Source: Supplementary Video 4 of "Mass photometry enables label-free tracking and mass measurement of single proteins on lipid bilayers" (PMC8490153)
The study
The authors use label-free, interferometric light-scattering microscopy to image single proteins on a flat supported lipid bilayer (DOPC and DOPS, 60–40) on glass. The test protein is dynamin-1, a large GTPase that remodels membranes. There are no cells and no fluorescent labels. The static glass background is removed by dividing each frame by a sliding median of the frames around it.

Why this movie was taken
It is a zoom-in on a short section of a longer recording of ΔPRD, a 90 kDa dynamin-1 mutant, at 10 nM in contact with the bilayer; no nucleotide is mentioned. Single panel. Protein particles appear as dark, diffraction-limited spots on a grey background; the contrast of a spot scales with its mass, darker meaning heavier. The grey bar gives contrast from -0.030 (black) to 0.010 (white). The printed clock runs from 0.000 to 0.713 s, about 3 ms per frame. Scale bar 1 µm.

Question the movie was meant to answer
How do individual particles behave on the bilayer over time, in position, number and contrast?

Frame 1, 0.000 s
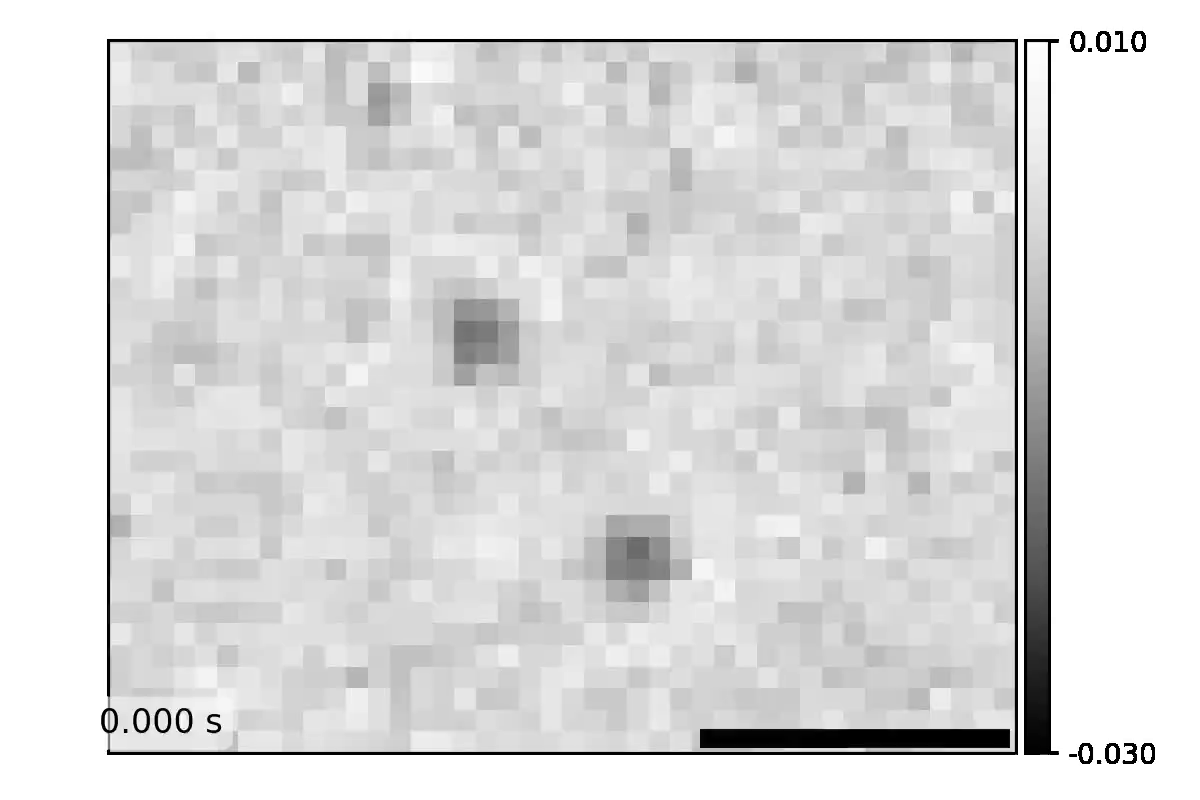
The system is a stripped-down membrane-fission reaction: dynamin-1 lacking its proline-rich tail, on a fluid, negatively charged bilayer. In neurons, dynamin's stalks assemble it into helical collars around the necks of endocytic vesicles, and GTP hydrolysis by its G domains helps constrict and cut them. The deleted tail recruits dynamin through SH3-domain partners; the stalk and the lipid-binding PH domain remain, so ΔPRD can still bind anionic lipid, here DOPS, and self-associate. Other work finds dynamin without GTP mainly as a tetramer in solution, a dimer of stalk-linked dimers, and sees tagged ΔPRD assemble into helices on DOPS [PMC8437954]. With no nucleotide mentioned and a flat bilayer, the likely events are binding, lateral diffusion, oligomer growth or breakup, and unbinding, which the movie can follow through each particle's position and mass-dependent contrast.

At the start the membrane is sparsely occupied: two clear ΔPRD particles sit just under 1 µm apart, well resolved and so not touching. Their similar darkness, about -0.015 and -0.016 at the darkest point, suggests similar masses, though without a calibration I can't assign a subunit number. A fainter mark near the upper edge could be a lighter particle or noise. Because the sliding median erases anything stationary, both particles are probably mobile or newly bound; one frame cannot show which.

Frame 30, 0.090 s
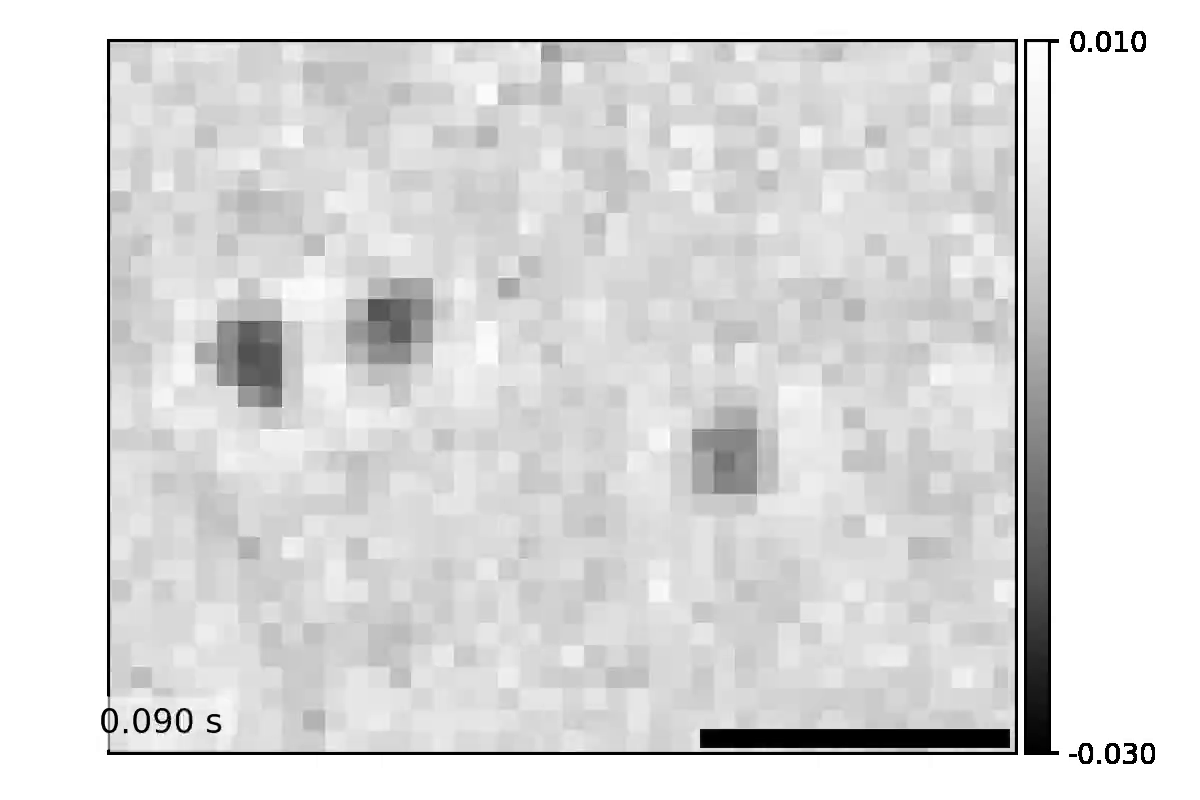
The ΔPRD particles are bound but free to slide, each wandering randomly in the plane of the membrane. The two original particles approach to about 0.55 µm, then drift to just over 1 µm apart without merging. Step by step they diffuse at different rates: the one that began lower at about 0.6 µm²/s, the other at only about 0.2 µm²/s, probably because lipid contacts drag each protein to a different extent.

Occupancy also turns over: a lighter particle appears for about three frames on the opposite side and is gone by 0.025 s, another skims the upper edge from about 0.03 to 0.056 s, and a third dark one appears about 0.45 µm from its nearest neighbour. This last one is absent at 0.084 s, at partial contrast at 0.087 s and fully dark at 0.090 s, already 0.4 µm inside the field. Sliding that far in one frame would be unlikely at these rates, so it probably landed from solution during an exposure. Splitting from the neighbour is unlikely, since the neighbour keeps its contrast.

The equal-mass suggestion now weakens: the particle beside the newcomer has mostly read darker (about -0.018 against -0.015) and is also the slower one, so it is probably heavier. At the place of the faint starting mark, a bright patch shows at 0.022–0.028 s, as the median leaves where something often sits but is momentarily absent.

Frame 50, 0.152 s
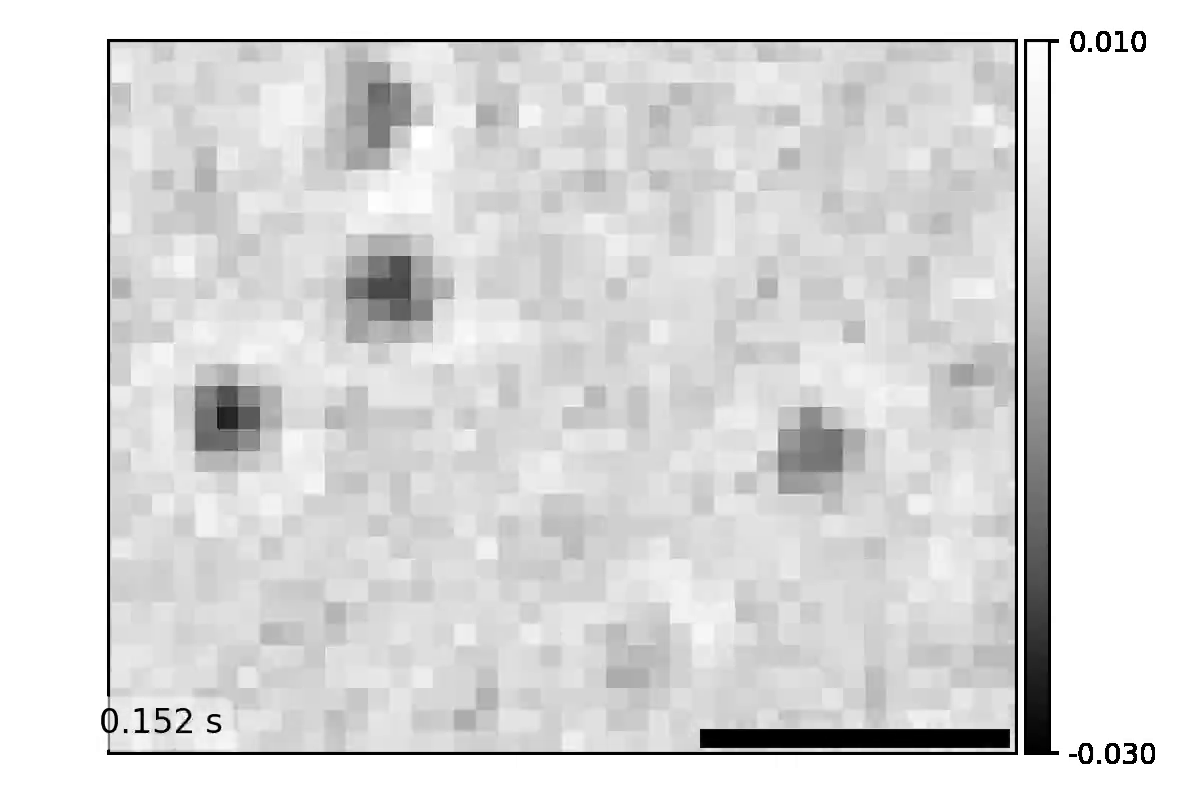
The ΔPRD population keeps exchanging while particles pass near one another without assembly. From 0.105 s a fourth particle sits beside the lighter, lone one, as close as about 0.27 µm at 0.109 s, then mostly 0.4–0.45 µm away. It fades at 0.127 s and is gone at 0.130 s, still about 0.4 µm off and well inside the field, so it probably unbound. The lone particle is the survivor: its track continues without a large jump and it gains no contrast, which rules against fusion.

Near the upper edge, a faint mark from 0.099 s becomes a clear particle by 0.133 s. It stays within roughly 0.05 µm while its neighbours wander, and it lies where the faint starting mark and the later bright patch were. Protein probably lingers or rebinds there, perhaps at a bilayer defect; a fixed flaw on the glass that subtracts imperfectly is another possibility.

The other two particles also stay separate, their gap widening from 0.45 to 0.65 µm. The earlier newcomer is now the darkest, about -0.023 at its core, and after an initial jump takes small steps (about 0.15–0.2 µm²/s), as does its neighbour, whereas the lighter lone one moves at about 0.5 µm²/s. More subunits contacting lipid could explain the added drag, but three tracks are too few to establish it.

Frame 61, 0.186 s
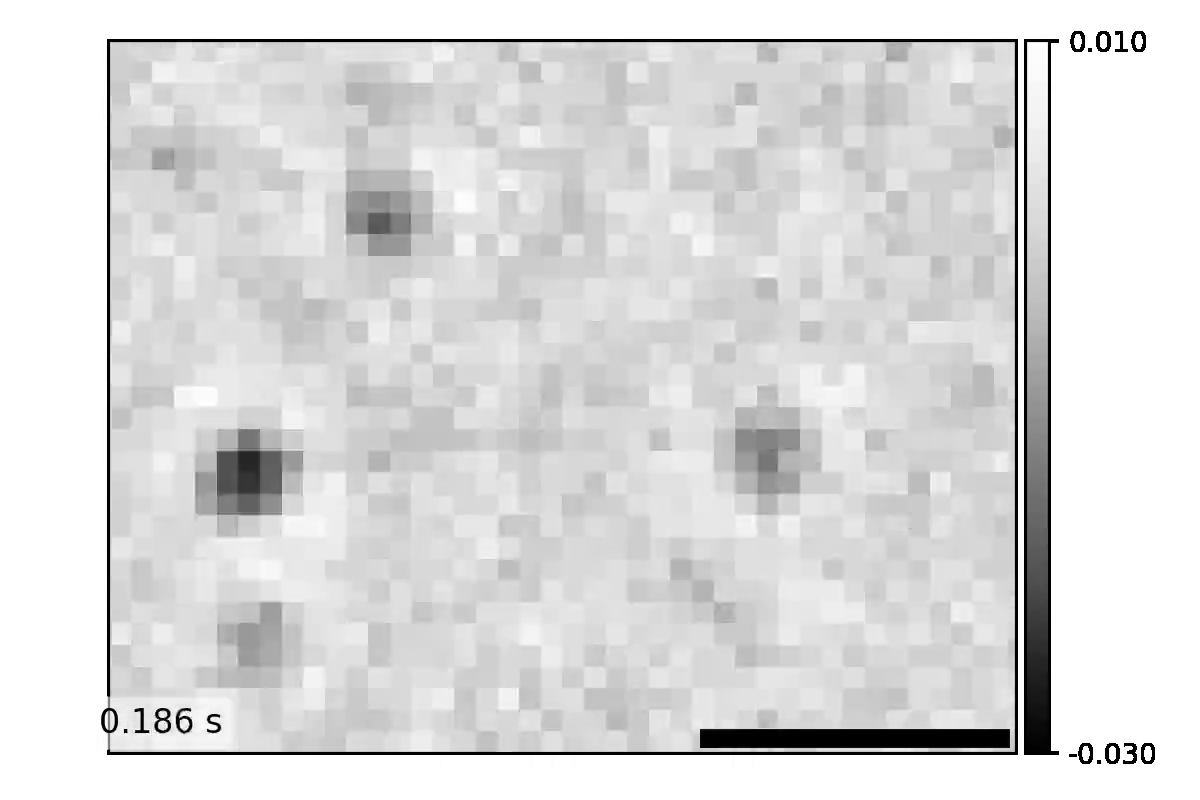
The ΔPRD population gains one particle while the protein near the upper edge flickers out, still with no visible assembly. That edge particle is clear at 0.158 s, fades in place by 0.167 s and is then barely above noise. It has kept within roughly 0.05 µm for about 30 ms, far less than its neighbours, so it was probably held there, by a bilayer defect or clustered lipid contacts. It may have detached, or the sliding median may be erasing it. Its neighbour comes within about 0.45 µm but shows no lasting gain in contrast, so the lost mass did not join it.

Meanwhile a lighter particle, cut off by the lower edge at 0.174 s, is fully inside by 0.186 s. This one probably arrived by lateral diffusion rather than landing within the field, having moved roughly 0.3 µm in its last 6 ms.

The earlier link between greater mass and greater drag now weakens: the darkest particle also jumps nearly 0.3 µm in those 6 ms, while the lighter lone one drifts only about 0.15 µm over the whole 34 ms. Random steps, local lipid contacts or bilayer defects could matter as much as oligomer size.

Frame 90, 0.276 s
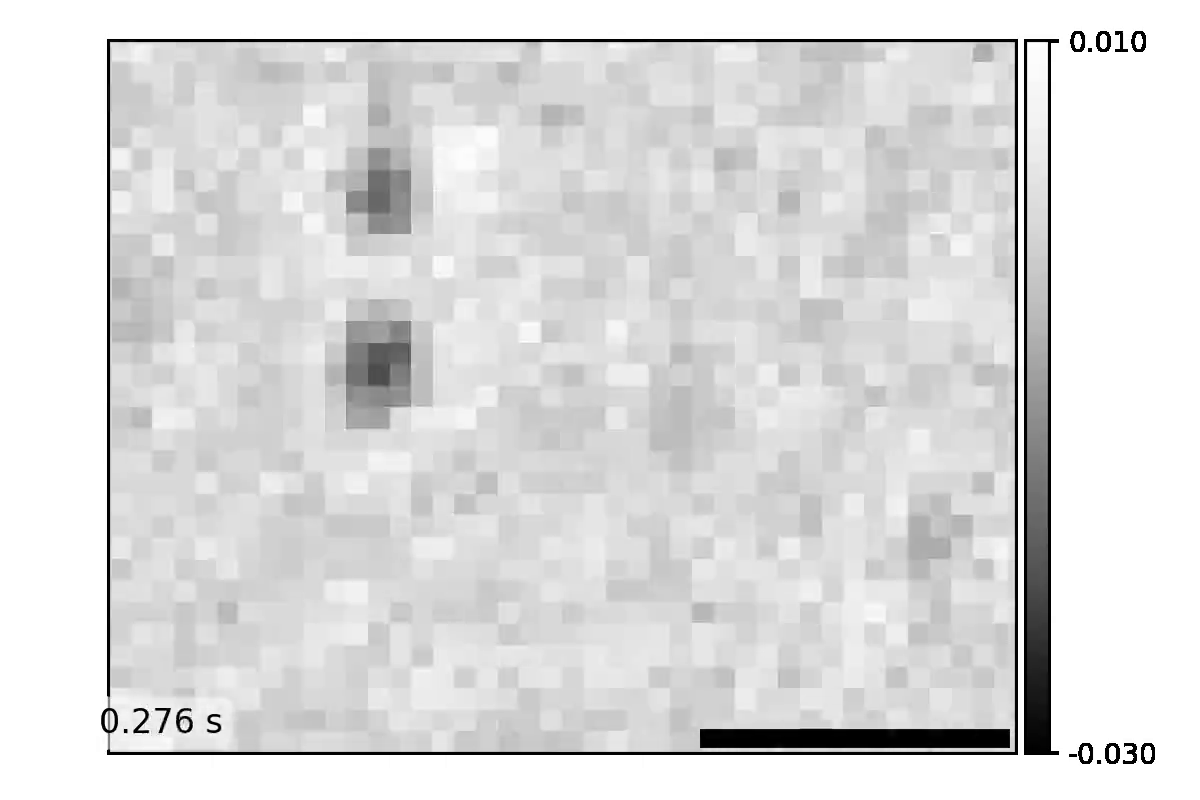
The ΔPRD population holds two persistent heavier particles while lighter ones bind, wander and drop out around them. The heaviest particle diffuses toward its upper neighbour, closing the gap from about 0.95 to 0.45 µm by 0.260 s, then they separate to about 0.57 µm. Dynamin oligomers are only tens of nanometres across, so even these near passes are probably not contacts. The upper one stays within roughly 0.15 µm and moves at only about 0.1 µm²/s, against 0.35 for the heavier one, perhaps held by multiple lipid contacts or a bilayer defect; so mass alone does not set the drag.

Elsewhere, the lighter lower particle moves toward the field edge and is gone by 0.205 s, by sliding out or unbinding. The lone particle pales at 0.198 s and is missing at 0.202 s; at 0.205 s one of similar final contrast starts to show about 0.6 µm away. That is about five times the distance expected from sliding in 6 ms, so unbinding with fresh binding, or a hop through solution, fits better. This particle then wanders for about 70 ms and is clear at 0.273 s but missing at 0.276 s. No partner darkens, so it did not merge, though a single blank frame cannot establish detachment.

The site near the upper edge is briefly occupied again several times.

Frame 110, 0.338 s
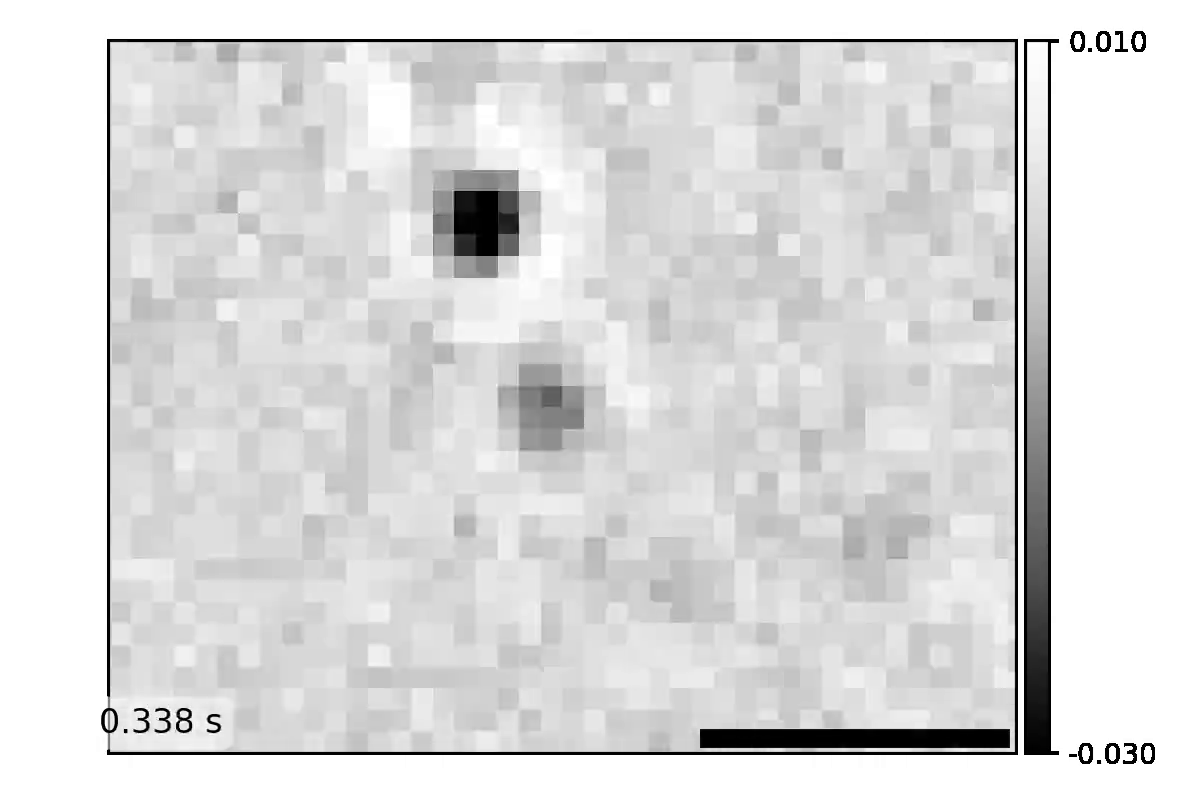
Two ΔPRD particles now appear to assemble into one heavier oligomer, the first convincing merger in the movie. The persistent upper particle and its heavy neighbour slide together until their images blend at about 0.27 µm at 0.307 s, then part to about 0.37 µm at 0.316 s. At no point in that first approach do they become one spot, so it need not have been a contact. They close again to about 0.28 µm at 0.319 s and 0.17 µm at 0.322 s, and by 0.326 s a single compact spot lies between their last positions, its core at the -0.030 limit. Judged from its unclipped flanks, its depth is about 0.050, close to the 0.053 expected from adding its partners (about 0.023 and 0.030), so little or no mass was lost. The spot stays single and dark while moving about 0.17 µm by 0.338 s, which favours binding over chance overlap. Stalk contacts probably join them, helped by confinement to the membrane, which makes repeated encounters likely.

The wandering light particle missing at 0.276 s is back within about 0.3 µm at 0.279–0.282 s. At 0.285 s it is faint, and a second faint spot shows about 0.5 µm away, which is clear from 0.288 s and stays separate. One molecule hopping through solution during the exposure, or one leaving as another landed, would both fit.

The upper particle's drift before merging weakens the earlier idea that a defect held it.

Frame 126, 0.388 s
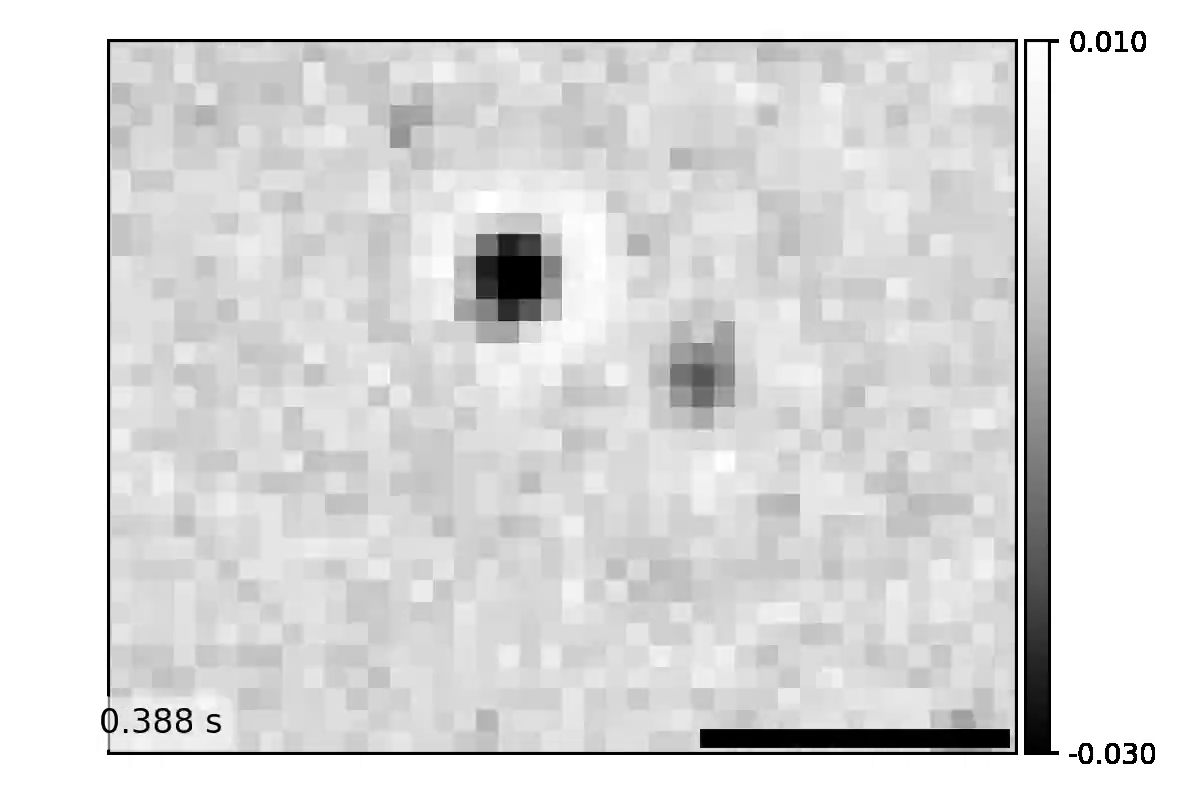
The merged ΔPRD oligomer holds together, and it now diffuses more slowly than the heavier of the two particles that apparently formed it, though no more slowly than the other. For roughly 60 ms since fusing it stays one compact spot with its core at the dark limit, whereas two unbound particles would probably have drifted apart in that time, so stable binding gains support. Clipping could still hide the gain or loss of a small subunit.

Its steps give about 0.15 µm²/s, against about 0.37 for the heavier partner and 0.16 for the slow upper one before fusion, so the complex may simply have kept the drag of its slower partner. The lighter particle covers about 0.5 µm, including nearly 0.4 µm in 10 ms, and even without that jump moves at about 0.5 µm²/s. This partly revives the link between mass and drag: more subunits probably mean more PH-domain contacts with DOPS, so more lipid must move with the complex. Two tracks cannot prove it.

The lighter particle approaches to about 0.5 µm and then moves off without lasting darkening, too distant to test whether the oligomer can recruit it. A second light particle, as dark as the first, shows for a single frame at 0.366 s, and fainter marks elsewhere do not persist; these are probably brief binding or noise.

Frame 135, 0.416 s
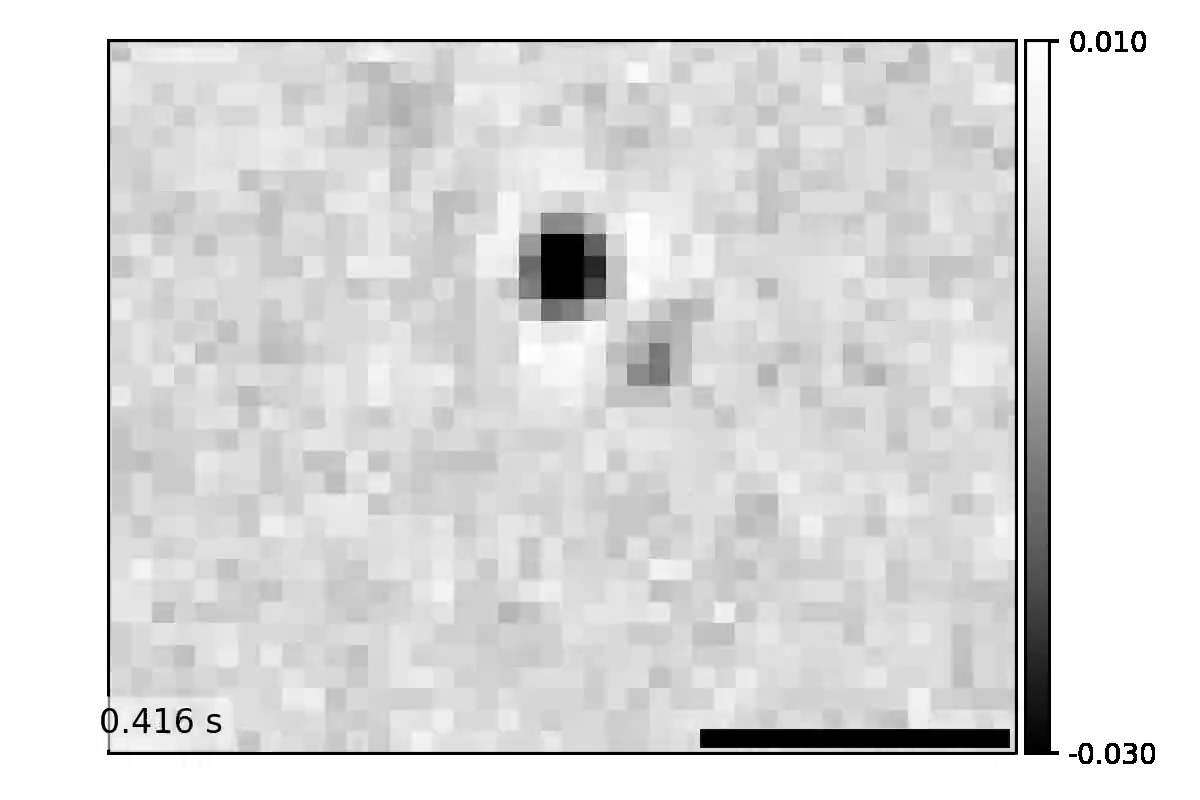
The ΔPRD oligomer and the lighter particle come close to a second encounter but remain separate. Their gap narrows unevenly from about 0.7 to 0.4 µm, opening slightly near 0.403 s as the lighter particle swings around, as expected of two random walks rather than attraction. That distance is still many times an oligomer's width, so their surfaces have probably not met and recruitment remains untested. No other clear particle lands or stays.

The oligomer stays one compact spot with its core at the dark limit, now roughly 90 ms after the apparent merger, so the bond holds. It creeps until 0.409 s, then shifts about 0.2 µm in 7 ms, much like the lighter particle's last step. Frame to frame it still moves less (about 0.3 against 0.6 µm²/s), in line with greater drag on the heavier complex, but nine steps are too few to settle it.

The lighter particle looks paler as it nears its neighbour, but the oligomer's bright optical ring could cause this, so subunit loss cannot be inferred.

